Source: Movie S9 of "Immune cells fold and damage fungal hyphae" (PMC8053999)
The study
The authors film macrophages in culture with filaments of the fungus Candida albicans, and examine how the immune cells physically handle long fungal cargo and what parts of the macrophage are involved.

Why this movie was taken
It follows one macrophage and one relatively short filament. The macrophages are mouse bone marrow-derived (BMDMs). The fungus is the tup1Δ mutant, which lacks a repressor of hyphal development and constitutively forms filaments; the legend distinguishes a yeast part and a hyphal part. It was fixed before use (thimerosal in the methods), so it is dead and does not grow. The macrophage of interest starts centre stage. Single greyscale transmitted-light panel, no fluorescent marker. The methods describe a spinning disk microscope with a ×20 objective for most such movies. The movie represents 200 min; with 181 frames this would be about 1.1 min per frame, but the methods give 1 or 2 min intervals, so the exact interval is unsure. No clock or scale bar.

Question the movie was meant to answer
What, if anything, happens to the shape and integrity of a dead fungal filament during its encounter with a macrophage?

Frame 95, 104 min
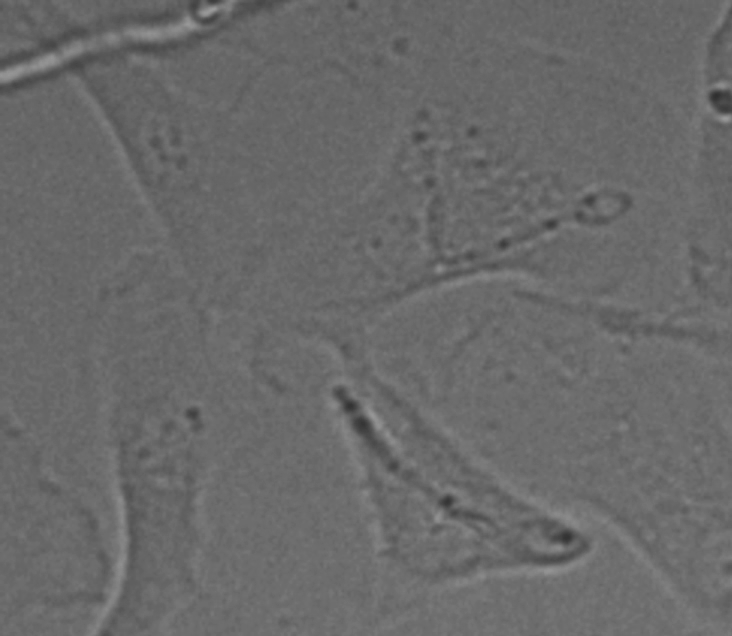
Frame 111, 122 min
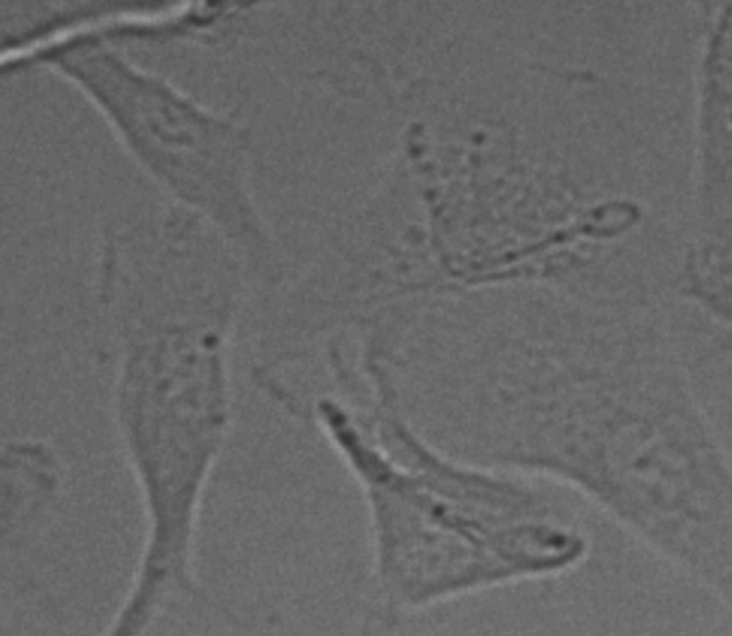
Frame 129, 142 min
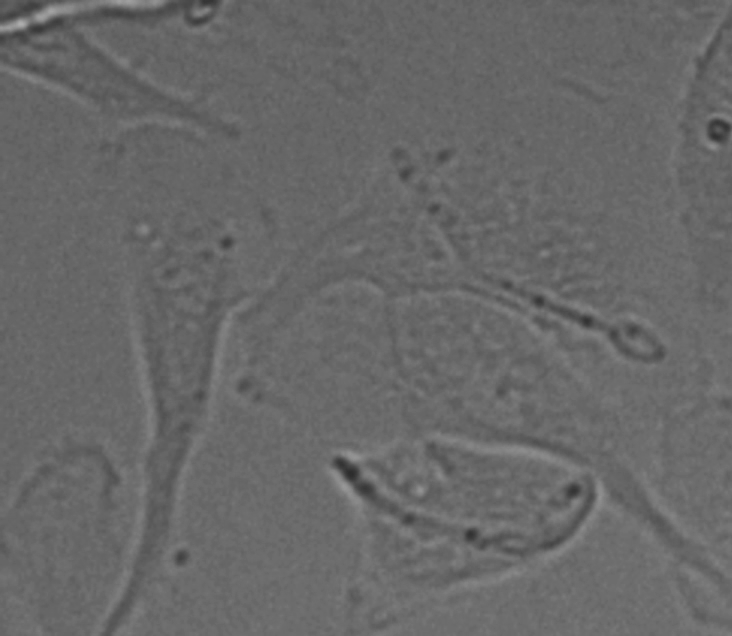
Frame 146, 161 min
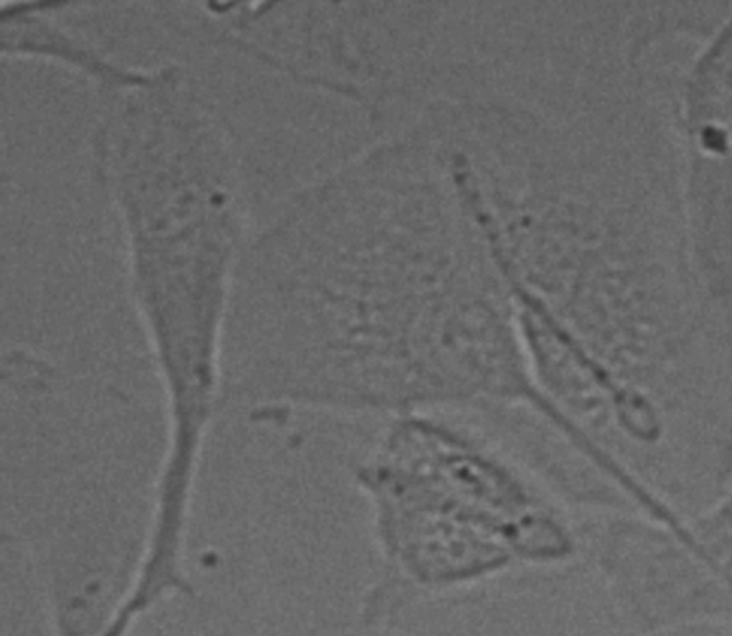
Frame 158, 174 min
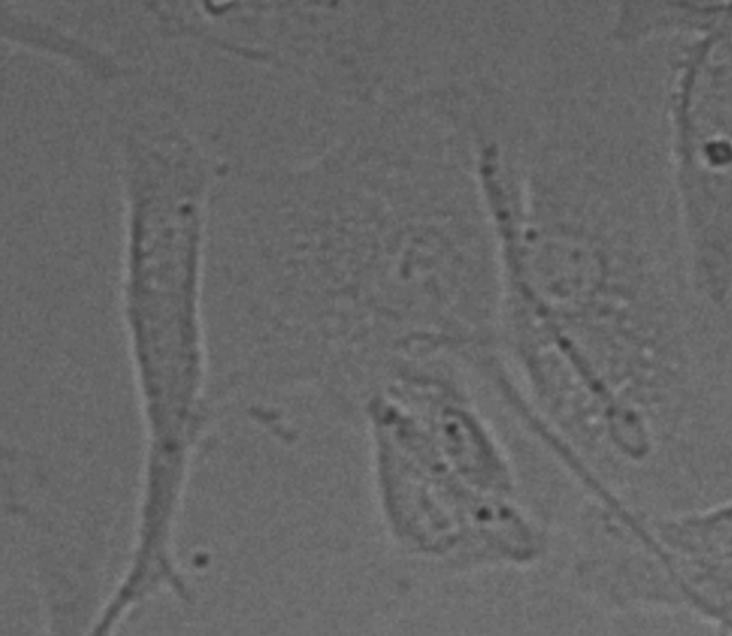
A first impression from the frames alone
Two-step failure: an abrupt swing with the junction still touching, then separation minutes later. Seen: the cargo closes to a hook from about 129 to 142 min and changes little to about 151 min. The outer compartment then swings inward at 152-153 min with its near end still meeting the inner compartment's pole. At about 156-158 min a gap opens. Inference: the swing may itself be the first failure, with one side of the wall or septum yielding so that the joint becomes a loose hinge, and the parting the second. That would be progressive or fatigue-like failure rather than one snap. A rise in host force at 152 min is the alternative.

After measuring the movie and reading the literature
A fungal filament pivots before it comes apart
In the one filament that broke in this film, inside a macrophage, the end compartment of a dead fungal filament first swung about 70 degrees around its joint over five to six minutes and then came away in the next minute; the film cannot show whether the swing was itself the first crack.

What cannot be tested comes first: there is no wall label, force reporter or second timed break, so the cause is open. What follows is one filament.

The filament is a short hypha carrying two yeast-like compartments in series. The macrophage folds it at the joint between those compartments, and the outer one comes off. The first reader proposed a swing with the joint still touching, then parting.

The order is real. I tracked internal granules relative to each other, since the field jitters. In the frame of the hypha and inner compartment, a single pivot fitted on frames 101-138 has radius 70 px and rms error 1.1 px, close to the inner pole. The outer compartment bends slowly from -34 to about -78 degrees and pauses at 141-150 min. It then turns a further 72 degrees over five intervals, 33 of them in one. Through frame 141 the radius stays at 68-73 px; at frames 142, 143 and 144 it is 89, 107 and 118. Parting begins at 155.6-156.7 min. A stricter fit on frames 101-136 misses the swing by up to 5 px, always without lengthening before frame 142, so small slip is possible (worked).

The mechanical inference is weaker. If the swing were when the joint became a loose hinge, earlier motion should look different; instead nearly the same pivot describes the slow bending. In S7 one dead filament folds faster, by eye from about 20 to 118 degrees in two intervals, and stays joined to the end, though its corner pales and may be damaged. I favour host force closing an already flexible joint until extreme fold separates it (about 55%).

One observation keeps the other reading alive. Between frames 139 and 140, during the swing and two frames before the gap, a small granule inside the inner compartment crosses to the other side of the axis. The outline then widens from about 13-15 to about 30 px. The hypha shaft also loses contrast but partly regains it at frames 144-146, so that part may be focus. The granule shift could be load let go by a partial tear, or a flattened compartment rolling as the macrophage moved it. The dark outline at the joint merges with the cell edge, so touching does not prove an intact wall.

The paper reports this breakage and fracture at folded septa, without a time course in what I read; a later paper also reports fracture at a septal junction. What is added is a measured pivot-then-part sequence in one filament, repeated in 0 of 4 other movies opened.

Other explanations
1. Swing as first failure, the reader's idea (about 30%). For: rotation sped up after a plateau of about 9 min; the roll or re-rounding of the inner compartment at f139-140 could be load released by a partial tear; a pivot shift of a few px is allowed. Against: no lengthening until f142; the joint had already turned from -34 to -80 deg; the faster swing in S7 stayed joined. Wall not visible, so untested.
2. Joint already severed, halves held together by phagosome or cell edge until f142 (about 12%). For: the dark outline round the hook merges with the macrophage margin, so continuity of outline does not prove continuity of wall. Against: radius within 68-73 px over 118 deg of turn is hard for loose pieces.
3. Tracking, focus or drift artefact (<3%). Measures are relative, and the hypha-inner distance stays 131-139 px to f153 while the outer compartment separates by about 50 px. Defocus could explain shaft contrast, not a granule moving 14 px sideways.
A sudden whole-cell contraction as the cause could not be tested: the segmentation merged with neighbouring cells.

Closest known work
Nearest: PMC8053999 (opened, source): folding and breakage at septa, including this movie. What is left as new is only the measured order in this one filament: pivot, then part. PMC11482207 (opened by keyword passages): macrophage fracture of an internalised C. albicans filament at a septal junction in a 3D movie; no pivot or two-step timing in those passages. PMC10581180 (opened by keyword passages): Cx43 and phagosome integrity affect folding; no fracture sequence found there. PMC12998087 (opened by keyword passages): macrophages bend long fibres below a rigidity threshold; the only breakage passage returned was from sample preparation. PMC11563782 (abstract only): bending stiffness of hyphae.

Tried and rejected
Macrophage area by texture segmentation: mask leaked into neighbouring cells, unusable. Hypha-tip tracking switched granules, so another hypha granule was used. Simple inner-outer granule distance misleads: it falls during pivoting and hides separation. The hypha-inner distance drops to 121-126 px from f156, after the event, by tilt or tracker error; later angles are not used. S1's fracture was not timed. Neighbouring filament in S9: bent to about a right angle, then straightened, still in line; viewed only, n = 1.

